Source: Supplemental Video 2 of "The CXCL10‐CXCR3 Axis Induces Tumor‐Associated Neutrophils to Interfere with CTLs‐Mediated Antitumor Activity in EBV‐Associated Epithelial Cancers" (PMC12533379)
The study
The authors examine how Epstein–Barr virus (EBV)-associated epithelial cancers (nasopharyngeal and gastric) affect neutrophils, in particular the release of neutrophil extracellular traps (NETs, extruded DNA webs), and what this means for T cells attacking the tumor.

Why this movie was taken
It is one of eight time-lapse videos (S1–S8) of neutrophils freshly isolated from healthy human donors and set in a matrix (10% Matrigel, 10% PureCol, 80% supernatant), then covered with supernatant. Supernatants came from EBV-negative (HK1, AGS) or EBV-positive (HK1-EBV, AGS-EBV) cancer cell lines; the series also covers DNase I, an enzyme that digests DNA. The caption gives only the number, so which supernatant, and whether DNase I was present, is unsure. Green is SYTOX Green, a DNA dye kept out of intact cells; the grey background appears to be transmitted light. Single panel. Z-stacks were taken every 10 min for 4 h, matching the 25 frames; no clock or scale bar is visible.

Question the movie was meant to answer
Do neutrophils in this supernatant release extracellular DNA over 4 h, and how does the SYTOX Green signal behave over time?

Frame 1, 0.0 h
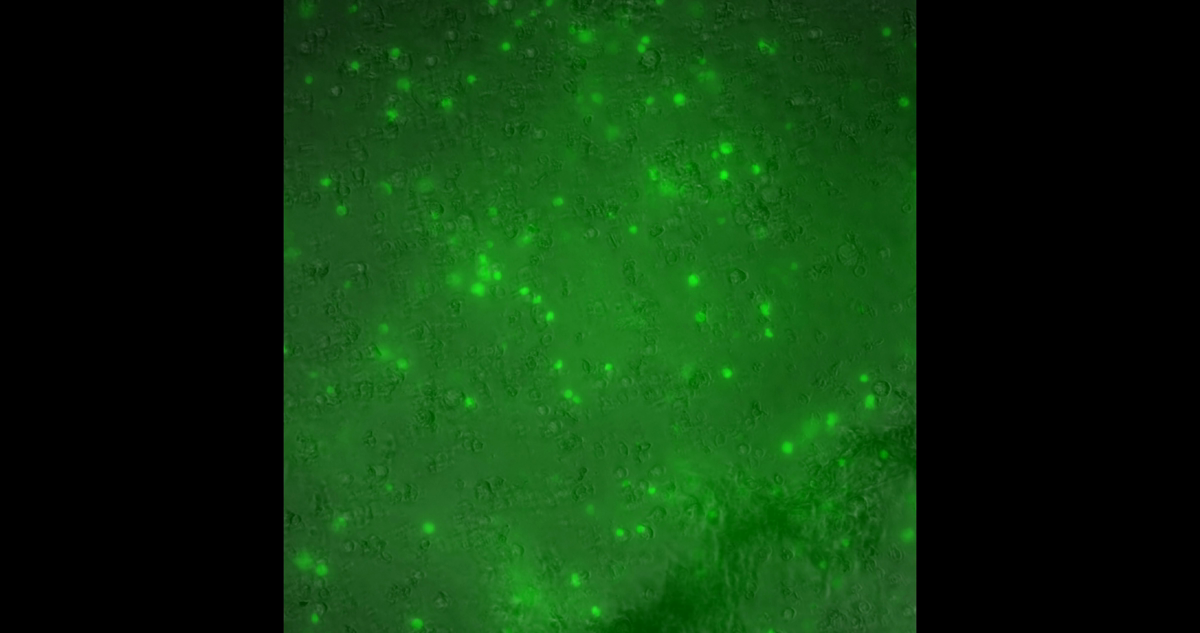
Human neutrophils sit in a soft Matrigel–collagen gel bathed in supernatant from cancer cells, and the movie asks whether those tumor secretions push them to expel their DNA. A resting neutrophil keeps its chromatin packed in a lobed nucleus. In NETosis, as known from other work, elastase and often PAD4 loosen histone–DNA packing, the nuclear envelope breaks down, and chromatin carrying granule proteins spills out, often over two to four hours. SYTOX cannot cross an intact membrane, so it reports either DNA exposed in a ruptured cell or DNA already outside. Shape helps separate these: compact spots suggest dead or permeable cells, while spreading clouds or strands suggest NETs.

At the start, most neutrophils still exclude the dye, visible only as unlabelled outlines in transmitted light. A minority, about 100 sites, already carries SYTOX-positive DNA, mostly as compact, roughly cell-sized or smaller spots, probably cells damaged during isolation and embedding or dying before imaging began. A smooth glow about as bright as many of these spots also fills the gel; it could be dissolved DNA, dead cells above and below the focus, or free dye. A few hazier patches could be loosened chromatin, but cells lying out of focus would look the same. No clear strands extend from any cell. The textured mass in one corner is probably clumped matrix or cells. This is the baseline against which new DNA release must be judged.

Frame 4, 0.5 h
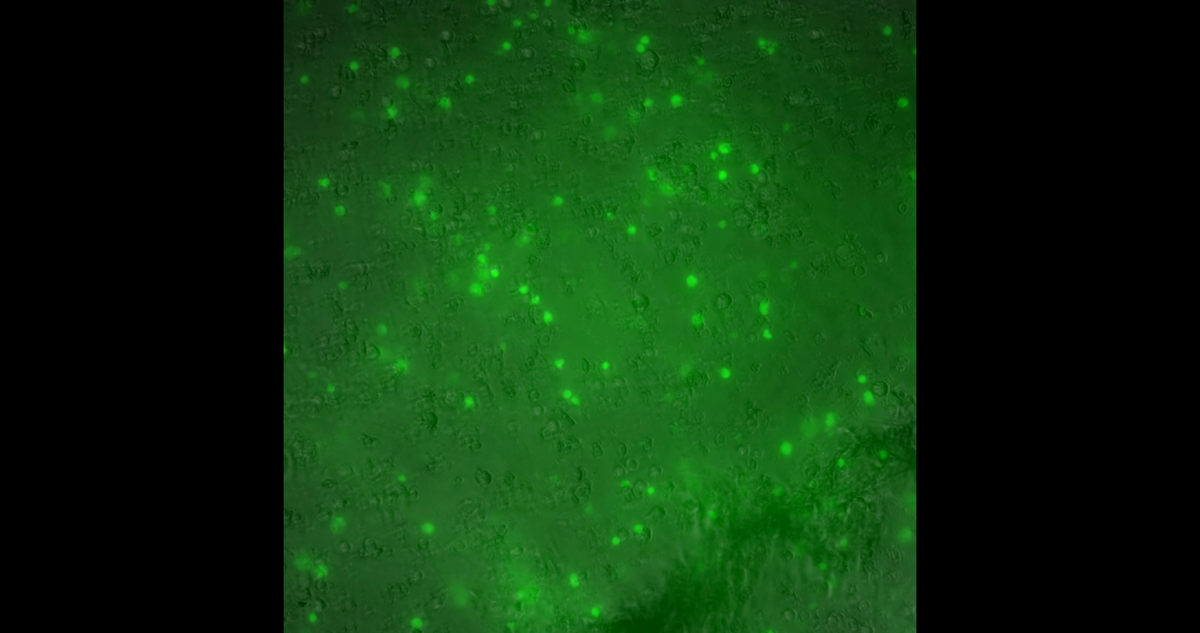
Most neutrophils still keep their membranes sealed half an hour in, but at least one has newly exposed its DNA. Beside a faint patch left of the central cluster, a bright SYTOX-positive body with a soft edge appears between 0.3 and 0.5 h, having been absent in the earlier frames. Dye entry within a single 10-min interval fits abrupt membrane failure, after which SYTOX binds the chromatin at once. The blurred edge could mean decondensed chromatin, but a dying cell slightly out of focus would look similar, and no strands spread from it. A second, dimmer haze emerges near the lower edge.

Most baseline spots keep their place and compact shape, as expected of already dead cells held in the gel. A hazy patch beside the central cluster fades, perhaps through DNA dispersal or digestion, or a shift in depth. Many unlabelled cells change position or outline, so the dye-excluding neutrophils are probably alive and crawling.

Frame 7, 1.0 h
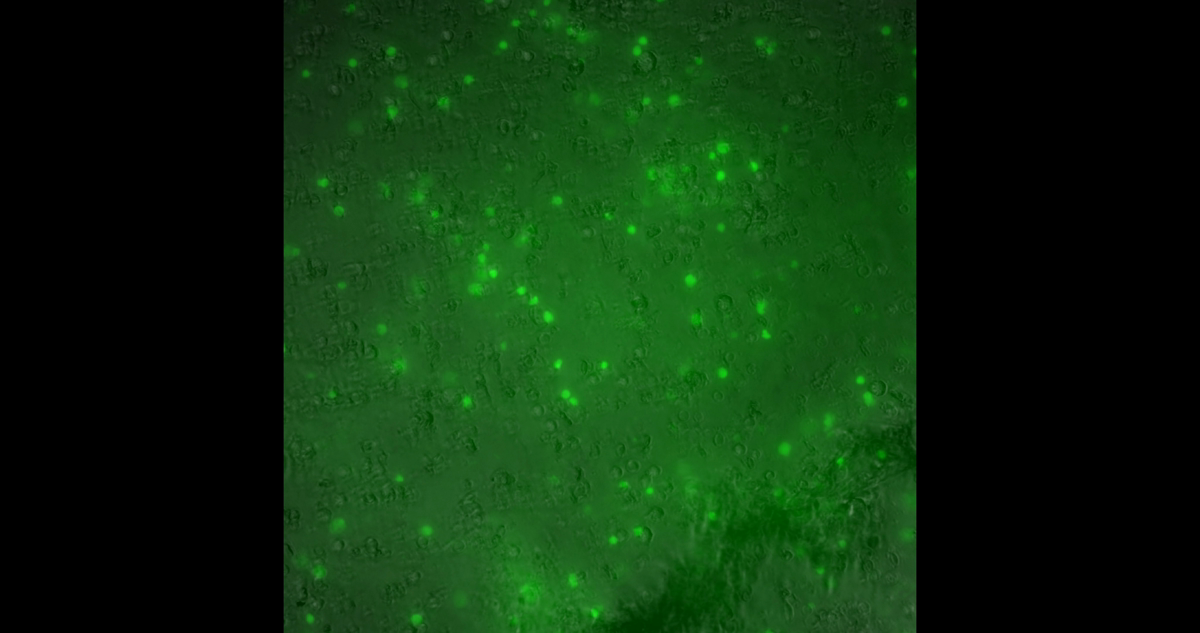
Exposed DNA is beginning to part ways: compact nuclei persist, while looser material fades where it lies. The neutrophil that exposed its DNA by 0.5 h has lost about a third of its signal, whereas neighbouring compact spots stay bright, so general bleaching is unlikely to explain it. Its patch does not broaden as it dims, and the signal summed over a wide area around it falls equally. Chromatin slowly spreading into the gel should instead have widened the patch. Nuclease cutting, with small fragments escaping quickly, fits better, although this one body slipping in depth remains possible.

Around a clump of cells above the centre, a small SYTOX-positive patch broadens into uneven haze by 0.8 h and stays broad at 1.0 h. This is the better candidate for NET release, perhaps from several adjoining cells, though no strands are resolved. Other hazes appear near the upper edge and beside the textured mass by 0.7 h and persist. Some older hazes weaken, so release and loss probably overlap.

Most neutrophils still exclude the dye and some shift position, so there is no synchronous wave of NETosis in the first hour.

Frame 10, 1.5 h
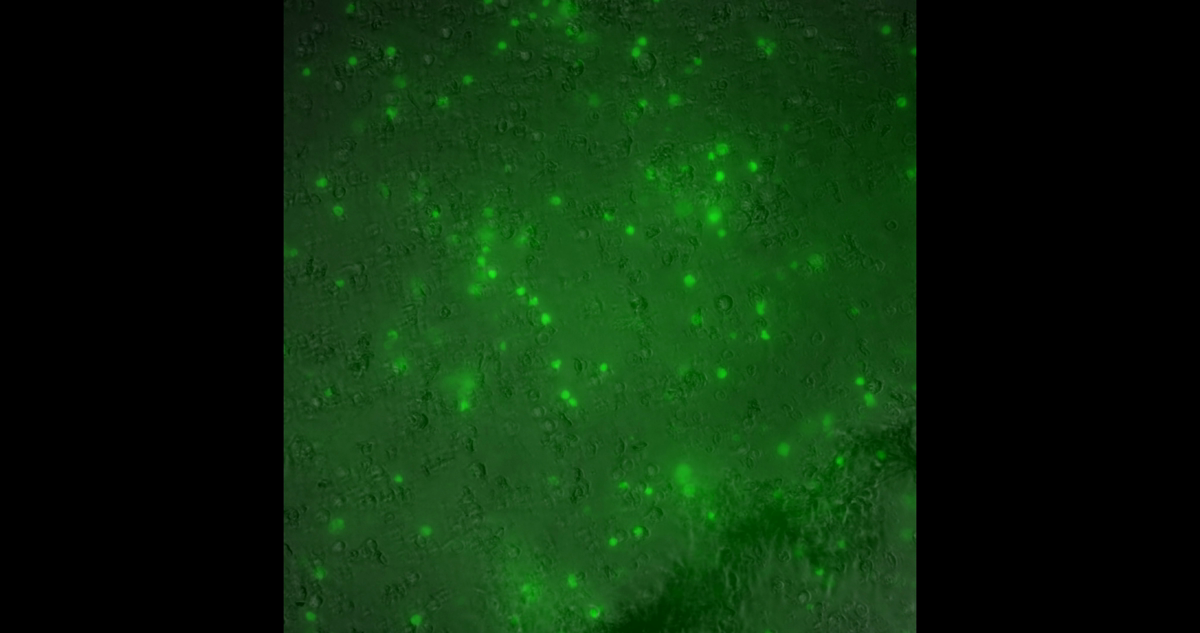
Neutrophils keep exposing DNA one after another, and the pace has picked up: at least seven new diffuse SYTOX-positive sites appear between 1.0 and 1.5 h, against about five in the whole first hour. By 1.2 h soft clouds light up at the upper end of the left-hand cell cluster, below the clump above centre and at the upper edge. By 1.3 h a bright diffuse body appears beside the textured mass and a dimmer one right of the clump, and by 1.5 h a bright body near that clump and a haze next to an old compact spot. Such scattered timing suggests each cell reaches membrane failure on its own schedule.

The clouds at the cluster and below the clump already fade by 1.5 h, while neighbouring compact nuclei stay bright and sharp. They shrink in brightness without growing wider, so loosened chromatin is probably cut up and lost rather than slowly spreading, whereas condensed chromatin holds its dye. The haze around the clump, which had seemed stable, has now largely faded too. The clouds are about twice as wide as a compact nucleus, which favours NET-like release, but without visible strands, lytic death remains possible. Most neutrophils still exclude SYTOX.

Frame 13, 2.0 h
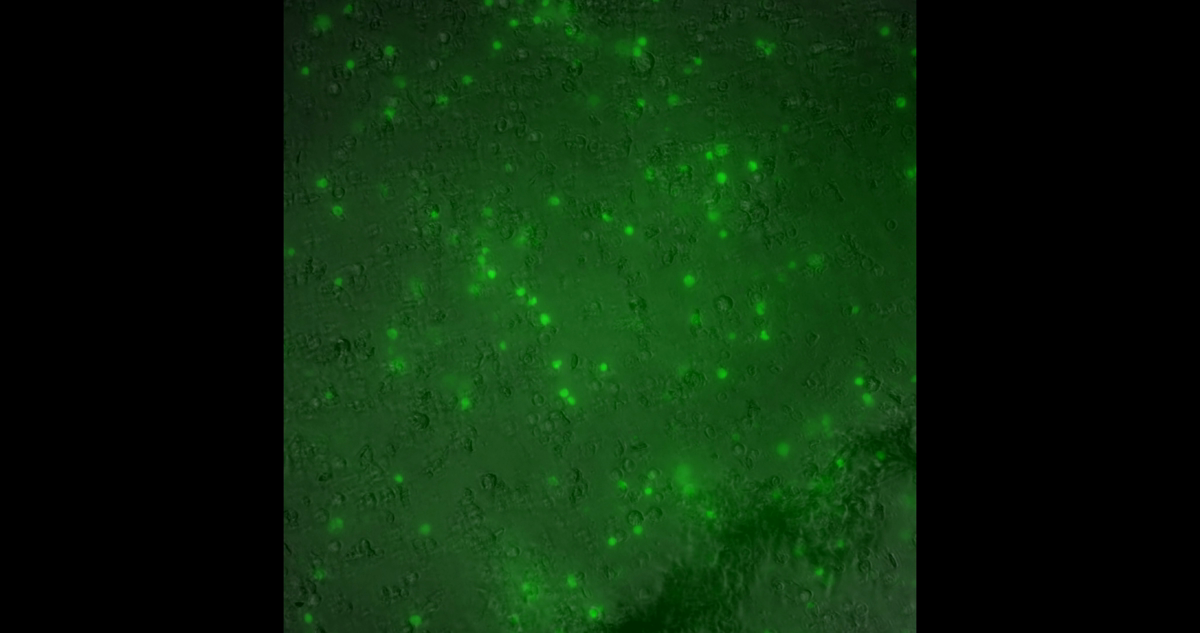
Loss of exposed DNA now outweighs new release at the sites that lit up most recently. The neutrophil near the clump that exposed its DNA by 1.5 h stays bright at 1.7 h, then dims through 1.8 h to about half its peak at 2.0 h. The haze beside the old compact spot falls to about a quarter over the same period, while the spot itself persists. The clouds below the clump and at the upper end of the left-hand cluster keep fading, and the body beside the textured mass also dims, though more slowly.

This repeated rise and fade, within tens of minutes, strengthens the case that opened chromatin is lost while condensed nuclei resist. Because the fading bodies do not widen, nuclease digestion is a better fit than slow spreading. It does not establish that DNase I was added, since neutrophil-derived or supernatant nucleases could contribute.

Release continues: hazes appear over the textured mass and at the upper edge by 1.7 h, next to a compact pair near the upper edge by 1.8 h, and in the upper left from 1.8 h, brighter by 2.0 h. Most neutrophils still exclude SYTOX, and no strands are resolved.

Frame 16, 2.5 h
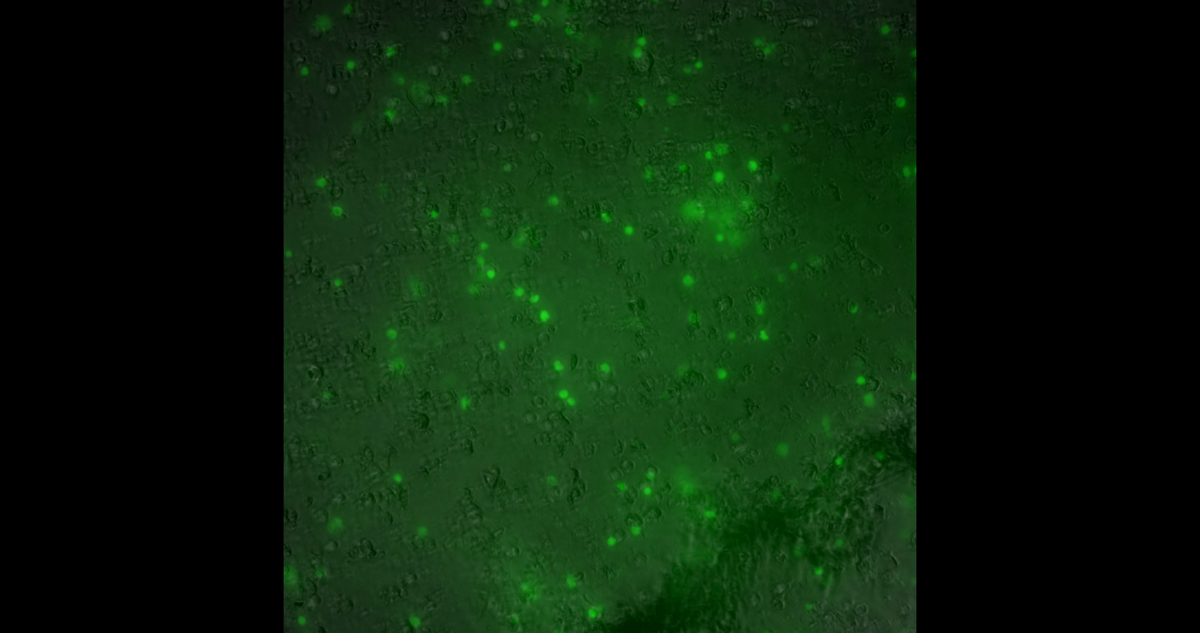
Several neutrophils in the clump above the centre release DNA almost together, the largest discharge so far. By 2.2 h an uneven SYTOX-positive cloud several cells wide covers the clump's left side, where at 2.0 h there were only a soft body and a compact spot. A second bright lobe joins it by 2.3 h, and both dim by 2.5 h. The width, the patchiness and the separate lobe point to more than one cell and favour spilled, decondensed chromatin over simple dye entry into dead nuclei, though strands remain unresolved. In other settings, clustered neutrophils prime one another through signals such as LTB4, and released histones or proteases can injure neighbours; either could probably link these releases.

The compact spot within the cloud survives as the haze thins, again fitting selective loss of loose DNA. Smaller hazes appear in the upper left by 2.2 h, already fading by 2.5 h, and at the lower left edge by 2.3 h. Most neutrophils elsewhere still exclude SYTOX.

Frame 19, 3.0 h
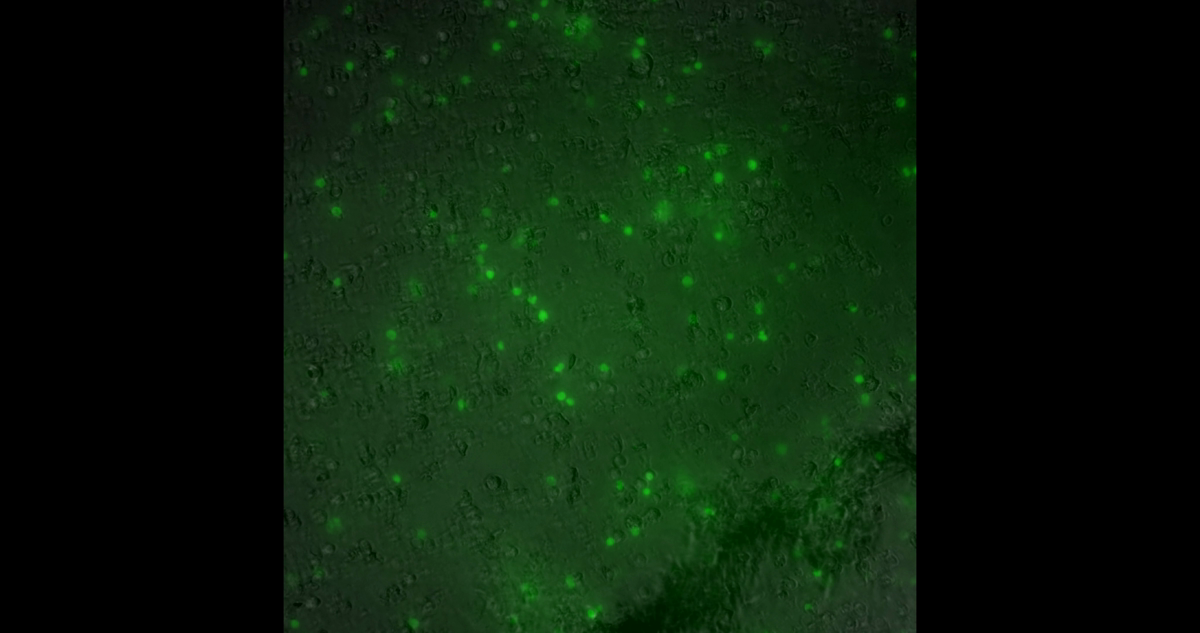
The large discharge in the clump is being cleared while release passes to a neighbour. By 2.7 h a new SYTOX-positive body lights up immediately left of the cloud as the earlier bright lobe, still in place, dims. This looks like a second neutrophil losing its membrane rather than one body moving. The step fits local spread of a death or priming signal, though chance timing is possible. By 3.0 h most of the cloud is gone and the new body is fading, while the compact spot inside the cloud persists. The glow across the gel is down to about half its starting level and compact nuclei to about three quarters, so some of the loss may be optical. The cloud, however, loses most of its signal in half an hour, far faster than the nuclei beside it, which still points to selective loss of loose DNA.

Another neutrophil near the upper edge exposes a diffuse patch by 2.8 h that is brighter at 3.0 h, and a weak haze reappears over the textured mass by 2.7 h. In contrast, a compact body near that mass keeps brightening gradually without spreading, more like slow dye entry through a leaking membrane than sudden rupture. Most neutrophils still exclude SYTOX, and strands remain unresolved.

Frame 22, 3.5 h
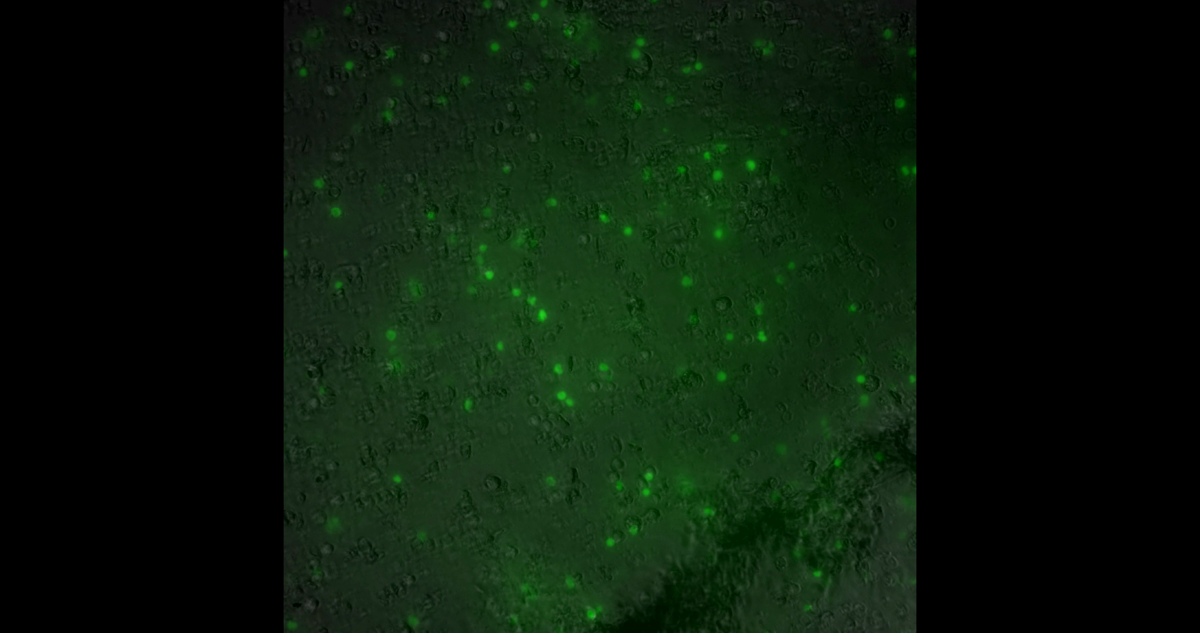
Loss of exposed DNA now outpaces release, and no discharge on the scale of the one in the clump occurs. The neutrophil that lit up left of that cloud by 2.7 h dims steadily through 3.2 and 3.3 h and has almost disappeared by 3.5 h. The last haze around the cloud's compact spot also clears, leaving the spot sharp and bright, and the broad patch near the upper edge fades to about half. Compact nuclei beside these sites dim only slightly, and the fading bodies do not widen, so nuclease digestion of loosened chromatin remains the better explanation, even though the background dims further.

New diffuse exposure is limited to one faint patch in the upper left, which emerges at 3.0–3.2 h and is already weakening at 3.5 h. The most susceptible cells may already have died, or the stimulus may be waning. Most neutrophils still exclude the dye, but few now move: only about one in twenty-five patches of cells is displaced over half an hour, against about a third at the start. The unlabelled cells have therefore probably stopped crawling while keeping their membranes sealed. A few compact SYTOX-positive bodies still shift by up to about a cell's width.

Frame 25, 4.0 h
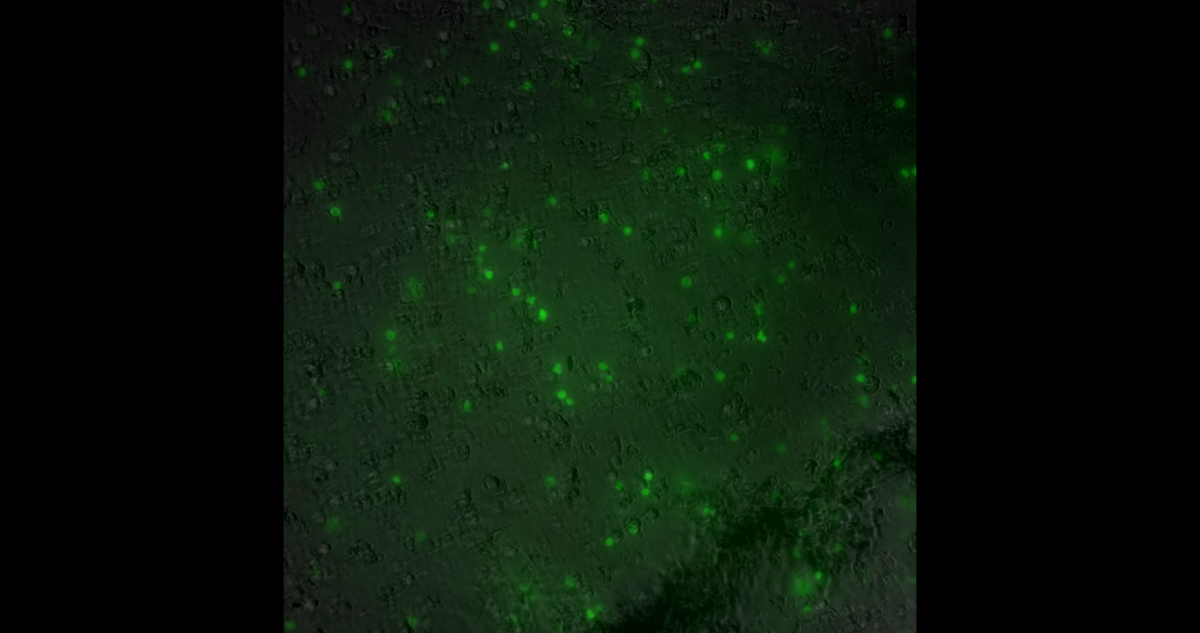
Neutrophils are still exposing DNA at the end of the recording, so the earlier suggestion that the susceptible cells were used up or the stimulus was waning now looks weaker. Beside a bright compact nucleus at the edge of a crowded group of cells, a diffuse SYTOX-positive body about twice as wide as that nucleus appears by 3.7 h, dims by 3.8 h and is below half its peak at 4.0 h. The compact nucleus barely changes and the body does not widen, so loosened chromatin is probably being digested rather than slowly spreading. Another broad body lights up by 4.0 h beside a compact spot in the textured mass, too late to show its fate. A weak haze emerges below the crowded group, and a small compact spot appears beside an old one near the centre, more like simple membrane failure.

Over four hours, DNA exposure was sporadic, at some 25 sites, and diffuse signal usually lost half its brightness in about 30 minutes, while most neutrophils excluded the dye and gradually stopped moving. Without resolved strands or NET proteins, neither NETosis nor the cause of clearance is established.

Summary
Neutrophils in this gel lost membrane integrity mostly one at a time, exposing their DNA to SYTOX, while most stayed sealed for four hours. Unlabelled cells moved early and then slowed: about a third of cell-textured patches were displaced in the first half hour, about 2–4% per half hour after 3.0 h. A minority had already exposed DNA at 0.0 h, mostly as compact nuclei, probably from cells damaged or dying before imaging. Some 25 diffuse bodies then appeared, many within one 10-min interval: about five in the first hour, seven between 1.0 and 1.5 h, and the largest at 2.2–2.3 h, when a cloud several cells wide formed in the clump above centre. A neighbouring cell followed by 2.7 h. Exposures were sparse around 3.0–3.5 h, and more appeared by 3.7 and 4.0 h. Diffuse bodies lost half their signal in about 30 min without widening. Compact nuclei kept a median of 89% at 2.0 h and 62% at 4.0 h. The glow across the gel fell to about 30%. Loosened chromatin was therefore probably digested, while condensed chromatin lost signal more slowly; part of the general dimming may be optical.

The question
The movie answers this partly. Some neutrophils do expose DNA, and the widest cloud, at 2.2–2.3 h, is the best candidate for extracellular DNA. Without resolved strands, a membrane marker or NET proteins, lytic death cannot be excluded. SYTOX does not build up: the number of bright spots stays near 100 throughout and total signal falls. In companion Videos 1 and 3 it does build up, with spots rising from about 74 to 200 and from 43 to 236, and old nuclei not fading. In Video 4 the glow fades as here, although spots still rise from about 47 to 117. This contrast would fit DNase I in Video 2, but the treatments are not labelled and display settings may differ. Fading of diffuse bodies alone is not diagnostic, because some fade in Videos 3 to 6 too. The movie therefore cannot show that tumor or EBV factors caused release, or that DNase I caused the loss.

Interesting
1. Loose DNA disappears within tens of minutes beside compact nuclei that dim far more slowly. The bodies fade in place, which argues against slow spreading and fits nucleases reaching open chromatin first. In another study, NETs fell to about 4% after 1.5 h with DNase and 26% with serum, while denser DNA–histone meshes took far longer [PMC9959986]. I am fairly sure of the difference, less of its cause. Test with nuclease inhibition, added DNase I and full z-stack quantification.

2. Several cells in one clump discharged at 2.2–2.3 h, and a neighbour by 2.7 h. NETotic neutrophils can induce NETosis in nearby cells in a density-dependent way [PMC10980821]. Across the whole field, however, diffuse bodies did not follow one another in space and time more than chance, though they lay somewhat nearer compact dead cells than random positions (median about 23 versus 31 pixels). My confidence in spread is low. Test at varied cell density, with LTB4-receptor or histone blockade.

3. Most neutrophils exclude SYTOX for four hours in the same bath, yet stop moving. They may differ in maturity, priming or local exposure, or be held by a setting gel; a slow response is also possible. I am confident that they exclude the dye and slow down, but not why. Test with longer imaging, maturity markers and a PMA challenge.

